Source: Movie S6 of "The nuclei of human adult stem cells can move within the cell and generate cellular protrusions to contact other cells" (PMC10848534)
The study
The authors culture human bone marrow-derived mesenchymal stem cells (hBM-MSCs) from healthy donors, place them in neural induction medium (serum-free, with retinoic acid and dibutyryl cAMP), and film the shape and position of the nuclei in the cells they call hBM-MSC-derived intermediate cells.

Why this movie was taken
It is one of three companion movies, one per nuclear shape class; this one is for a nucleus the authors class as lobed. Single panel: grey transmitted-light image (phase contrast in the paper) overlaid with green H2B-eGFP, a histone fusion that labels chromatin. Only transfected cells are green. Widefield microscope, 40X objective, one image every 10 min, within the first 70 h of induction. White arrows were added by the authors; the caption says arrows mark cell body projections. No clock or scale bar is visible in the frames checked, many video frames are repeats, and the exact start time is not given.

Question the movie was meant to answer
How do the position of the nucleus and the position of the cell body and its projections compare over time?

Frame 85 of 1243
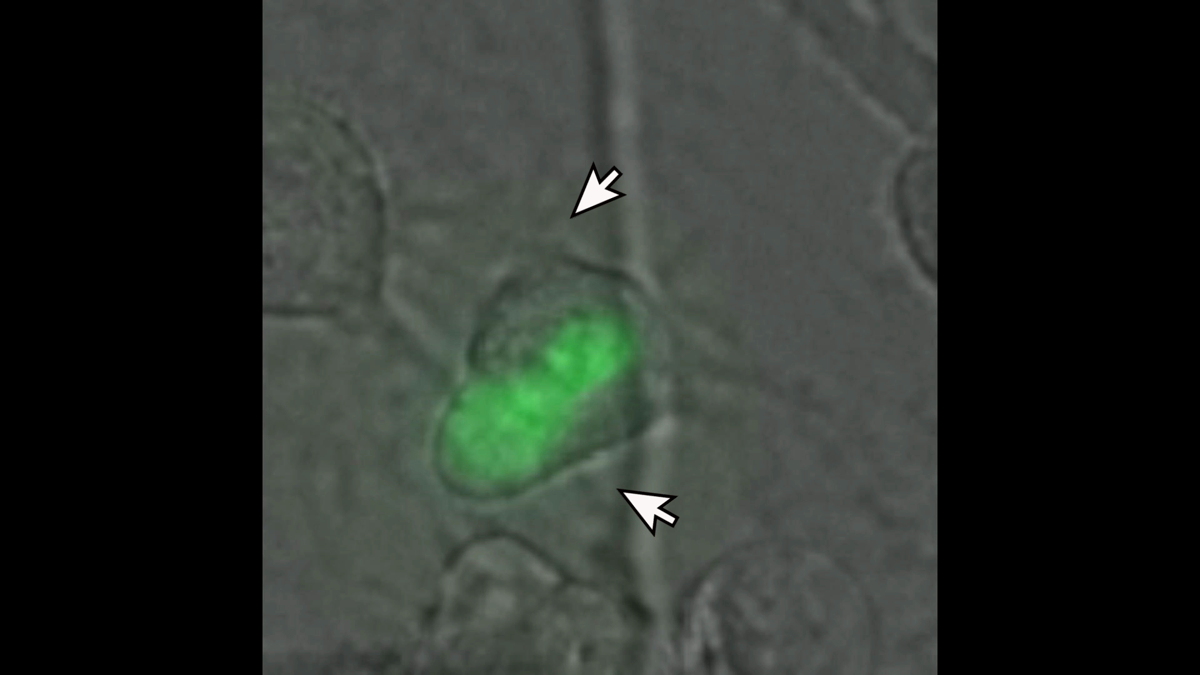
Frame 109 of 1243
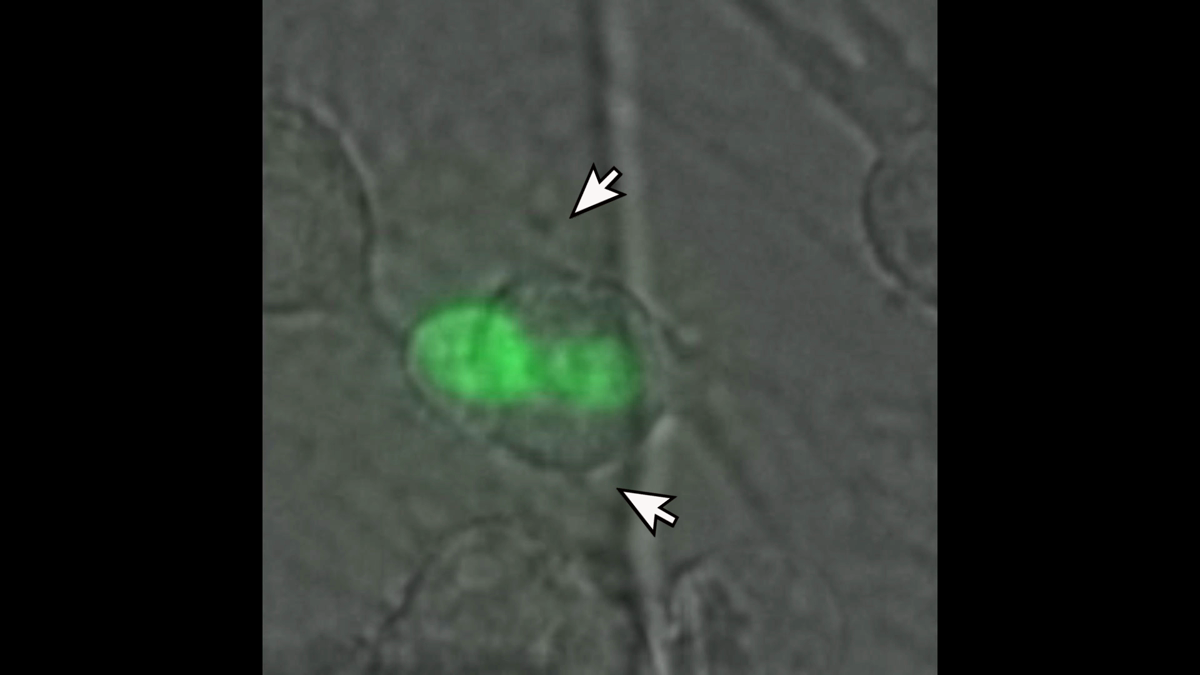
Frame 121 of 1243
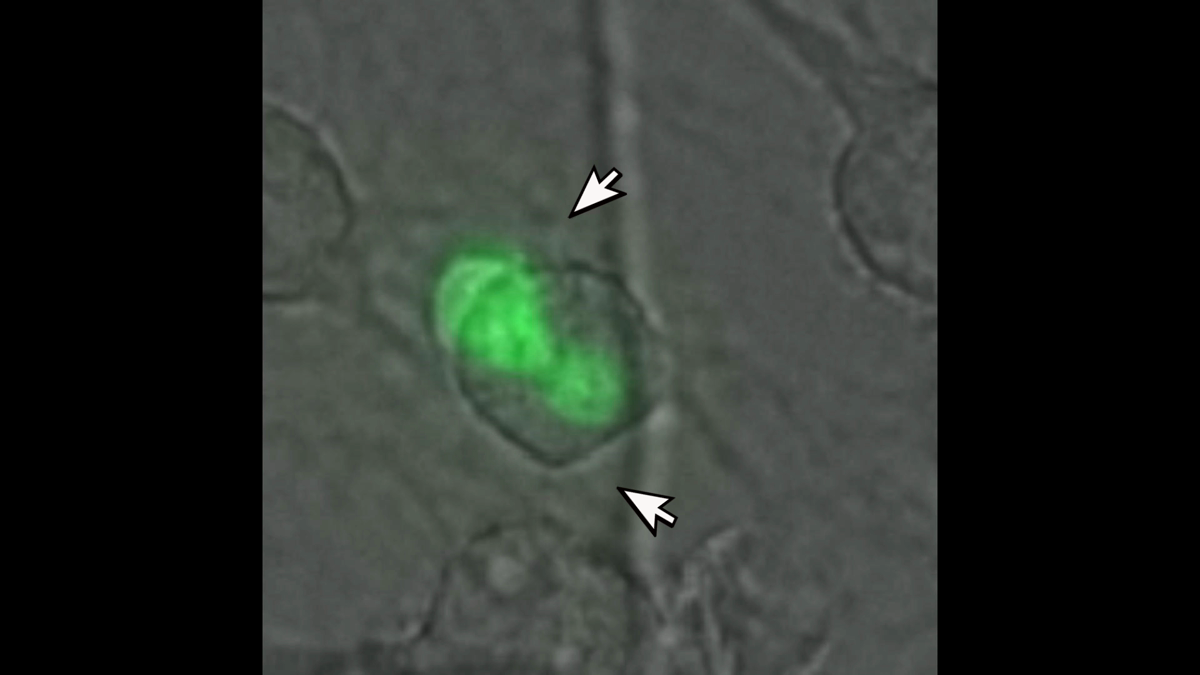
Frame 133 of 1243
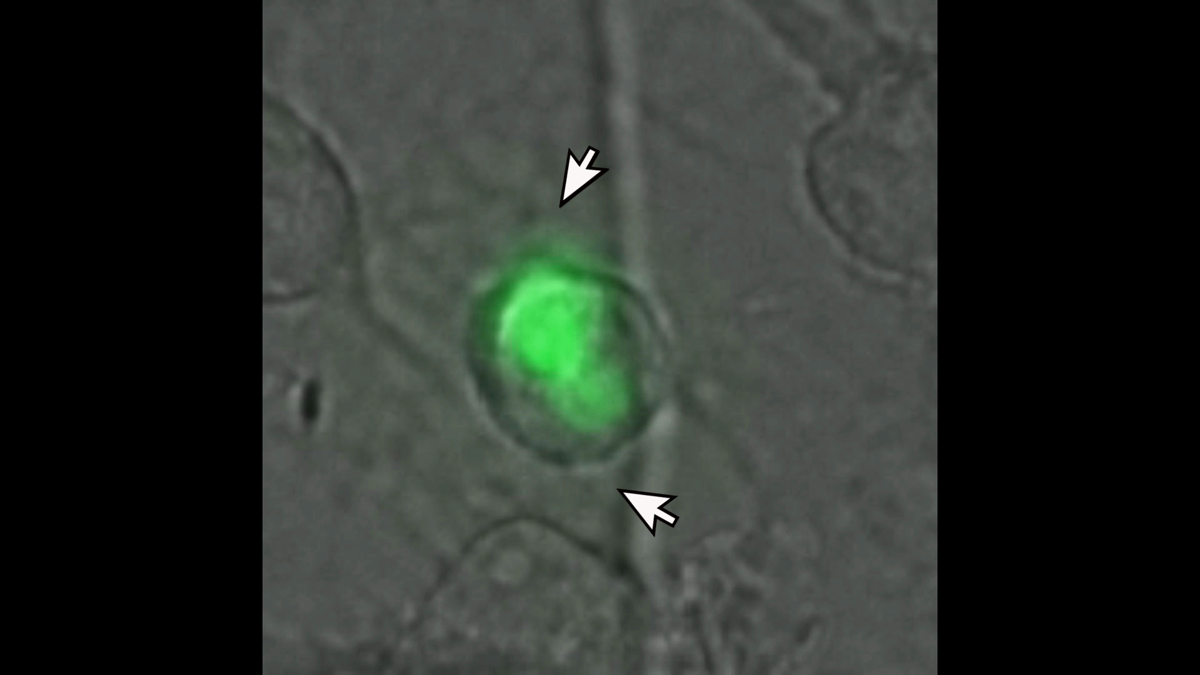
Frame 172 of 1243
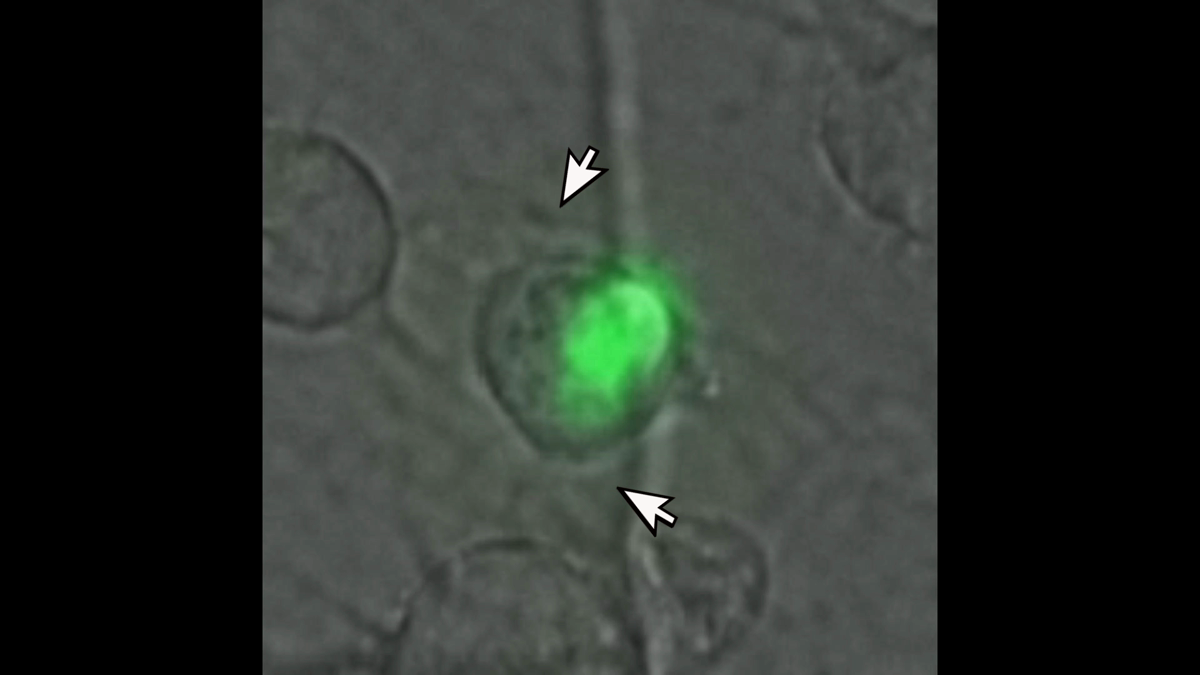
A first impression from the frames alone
The nucleus switches from one-way turning to long rocking at about the time its lobes stop overlapping and the large lobe enters a bulge. The sampled frames show the large lobe pass successively along one flank (85-109), toward the first projection (121-133), across to the opposite flank (172) and toward the second projection's side (208). After about 277 it mostly rocks, despite hundreds more frames. The turning phase includes compact, bright, overlapping forms (133-248). The arrested phase begins with a long dumbbell whose large lobe juts beyond the main body. This suggests a geometric brake: the nucleus can tumble while it is tilted inside a rounded body, but locks once it lies flat with one lobe in a bulge. The notes propose that torque falls or becomes balanced. Confinement could instead stop rotation with no change in torque. Lobe identity through frame 142 is inferred.

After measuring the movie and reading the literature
Two-lobed nucleus circles the cell, then stalls
In one cell, a two-lobed nucleus swept clockwise for about four hours, stalled for at least twelve and later crept on the same way; it turned fastest while long and jutting into a bulge, so that posture alone does not lock it.

The missing tests first. No file gives depth, force or a lobe mark, so the cause of the stall is untested, and new tracking in two other cells partly favours the first reader.

What is seen. I followed the long axis of one two-lobed nucleus through 199 distinct images, about 33 h. Between frames 76 and 214 the large lobe swings about 220 degrees clockwise, fastest at the start (84 degrees/h). A fitted break falls at frame 226, followed by about twelve hours of rocking. From about frame 745 it drifts clockwise again, ending 382 degrees from its start by axis, roughly one circuit. Lobe identity is ambiguous in two images, 178 and 184. The substrate does not rotate.

Why a strict brake fails here. The nucleus was as long during fastest turning as during the stall (241 versus 242 px), and the lobe stuck out at least as far (52-59 px at frames 85-97, 52 px at 277). The fitted stop precedes re-lengthening by over an hour (226 versus 271). In Movie S5 one tailed nucleus goes right round, about 405 degrees, and is no slower with its thick end outside the fitted body (6.0 versus 5.1 degrees per step). The first reader's stated refutation is met in these two cells.

What speaks for a weaker brake. In this cell, step size falls slightly with length (rho -0.17). In S12 and S14 elongated nuclei turned less per hour than compact ones (5.5 versus 13 and 15 versus 26 degrees), although a round outline gives a noisier axis, which inflates that difference. The S13/S14 cell turned while compact, then stayed as a bulged dumbbell. So elongation or bulging may make pauses likelier; it is not sufficient for one.

Inference. An intermittent drive seems to carry the nucleus round an anchored body. Its nature, any cytoplasmic co-flow, and what pauses it (weak drive, dish line, projections) are open.

Known or new. Fig. S3C shows stills of this cell, and the paper reports repositioning with fixed projections. In passages read it gives no angle, direction or phases. One-way nuclear rotation is known in Caco-2 cells, clockwise, through dorsal actomyosin. What is left as new is one angle record and its order relative to shape. All three position-movie nuclei went net clockwise on screen, but three selected cells of unknown image orientation prove nothing.

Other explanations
1. Geometric brake (first reader), strict form: flat plus bulge locks the nucleus. Against: frames 76-109, order of events, S5. For: S12, S13/S14 and the weak S6 length trend. 10%. Weak form, in which length or bulging makes turning slower or pauses likelier: not excluded, 20%.
2. Local trap at the raised line (Grid-500 dish, Methods, 22) or between anchored projections. For: the stall begins with the large lobe at the line (9). Against: an S5 lobe crosses such a line (16). Untested beyond that. 12%.
3. Whole-body rotation. Against: fixed surrounding ring (18) and projections (23). Granule correlation inside the body was too weak (0.2-0.7), so cytoplasm flowing with the nucleus is open. 3% for the whole body.
4. Lobe swap at 172-190, so no full turn. Against: bright lobe outer before and after; two ambiguous images (6, 9). 3-5%; this would change the observation, not the order of events.

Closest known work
Nearest, opened: PMC10848534 (same cell; repositioning in an anchored body, no angles or phases in passages read). PMC9712539 (opened, passages; same group): kidney-shaped nuclei 'move rapidly around the cell', lobed nuclei make transient protrusions; no turn-stall analysis in passages read.
PMC12387757 (opened, passages): single spread Caco-2 cells rotate nucleus and cytoplasm clockwise seen from above; dorsal actomyosin drives it; Rho Activator II stops it. Same: persistent one-way nuclear rotation. Differs: spread cells; no lobed nucleus in a bulge in passages read.
PMC3972233 (search abstract only): oscillating nuclei in patterned glioma cells.
Left as new: the measured angle record of one lobed nucleus (turn, stall, same-way drift) and its order relative to length and bulge.

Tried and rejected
Dynamic-programming outline of the body (10): wrong in several frames (e.g. 103, 190). Circle fit (11): too small in some frames (R 74-80 px, e.g. 103-151), so those depths are not used, and the S6 bulge correlation is weak evidence. Granule rotation (18): the green control follows the nucleus (0.72-1.00) and the outside ring gives 0, but granules correlate too weakly to use. S13 orbit before rounding and at 1699-1771 is unreliable; S14 axis is ambiguous when round (21, 39). S12 and S14 polarity by thickest point agreed with the continued axis in only 33% and 43% of images (39), partly because the starting end was arbitrary, so only unsigned axis turns are used there. S5 and S4 have no comparable stall, but their movies are shorter (75 and 108 images) than S6.

